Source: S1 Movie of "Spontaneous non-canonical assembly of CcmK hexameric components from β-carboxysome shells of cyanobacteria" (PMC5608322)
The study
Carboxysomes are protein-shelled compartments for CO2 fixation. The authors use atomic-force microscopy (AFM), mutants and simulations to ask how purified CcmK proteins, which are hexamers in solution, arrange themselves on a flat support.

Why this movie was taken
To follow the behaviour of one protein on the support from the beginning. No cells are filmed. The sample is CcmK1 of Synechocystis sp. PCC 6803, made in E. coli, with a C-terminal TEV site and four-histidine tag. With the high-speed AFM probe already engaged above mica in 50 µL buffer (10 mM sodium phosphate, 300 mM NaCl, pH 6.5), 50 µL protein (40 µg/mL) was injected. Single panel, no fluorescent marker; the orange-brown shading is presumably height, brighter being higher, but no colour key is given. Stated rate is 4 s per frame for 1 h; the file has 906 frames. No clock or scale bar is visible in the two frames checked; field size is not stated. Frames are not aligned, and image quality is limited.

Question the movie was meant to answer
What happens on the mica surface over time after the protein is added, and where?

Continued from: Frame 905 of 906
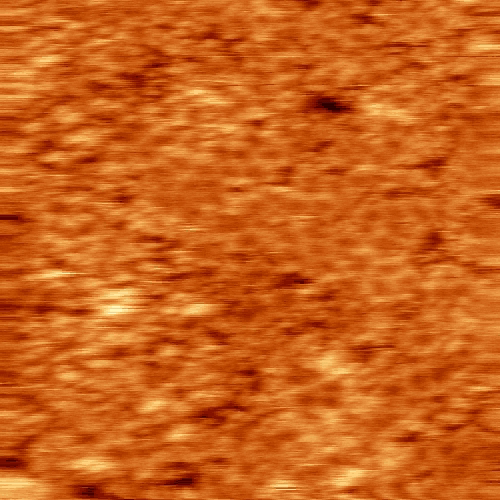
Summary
CcmK1 forms flat hexamers that, in related shell proteins, join edge to edge. Here it went from brief, scattered adsorption to a nearly complete layer built as a polygonal mosaic. Times assume the 906 file frames span 1 h; injection is not visible.

Particles were fewest near frame 15 (1 min), then rose in number several-fold by about frame 53 (3.5 min) and levelled off. Up to frame 253 (17 min) they mainly broadened, while early clusters, including an arm at frame 139 (9 min), dissolved. The first lasting patch stood near the lower edge by frame 367 (24 min), and several were clear by frame 463 (31 min). Patches widened by frame 577 (38 min), merged by frame 665 (44 min) and left mainly seams and pockets by frame 739 (49 min). Gaps then reopened, narrowed and partly closed until the end (60 min). Abrupt broadening near frames 331 and 507 (22 and 34 min) was at least partly a probe or tracking change.

From about frame 463 the patches show low-centred cells with raised walls, unequal in size and mostly with five to seven neighbours. These are probably small hexamer clusters, not single hexamers. Lateral contacts probably hold them, while isolated hexamers escape easily.

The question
Particles first adsorbed reversibly across the whole field (frames 1–139). Separate sites then retained patches, notably near the lower edge, beside the left margin and in the lower right (frames 367–577). These grew at their edges, apparently by adding mosaic cells, and merged with consolidating clusters between them (frames 577–739), giving a nearly continuous layer with a few persistent pockets (frames 773–905).

The movie answers the question partly. Patch growth, coalescence and the polygonal mosaic are clear. Injection time, exact rates, layer thickness and the arrangement of hexamers inside each cell are not, because the clock, scale and height key are missing, the display is rescaled, and late scans are smeared. Binding and loss cannot be fully separated from displacement by the probe.

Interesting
1. The layer is a mosaic of cells about a twentieth of the field wide, not one even lattice. A single repeating hexamer lattice would have equal units with six neighbours, so something may limit the size of each flat cluster, such as a tendency of hexamers to bend. In the study's simulation, hexamers form stable patches of 15–20 with raised borders. The mosaic is secure here and also appears in the study's other movie of a tagged CcmK1 sample; its cause is a guess. Image the cells at hexamer resolution, and change hexamer-edge residues or the support to see whether cell size changes.

2. Patches became stable only after a long period of turnover, then spread and merged. This could mean a nucleation threshold set by surface crowding. Confidence is moderate, as slow mixing could also cause delay. Measure lag and patch number across protein concentrations.

3. Gaps reopened and closed while mosaic cells beside them kept their places, and a pocket right of centre near the top survived to frame 905. Edge hexamers may exchange and allow repair, and some gaps may persist where cells fit badly. Confidence is moderate, since scanning could remove protein. Vary tip force and scan interval, then wash out free protein: reopening without refilling would support exchange with solution. Whether this applies to carboxysome shells is unknown.

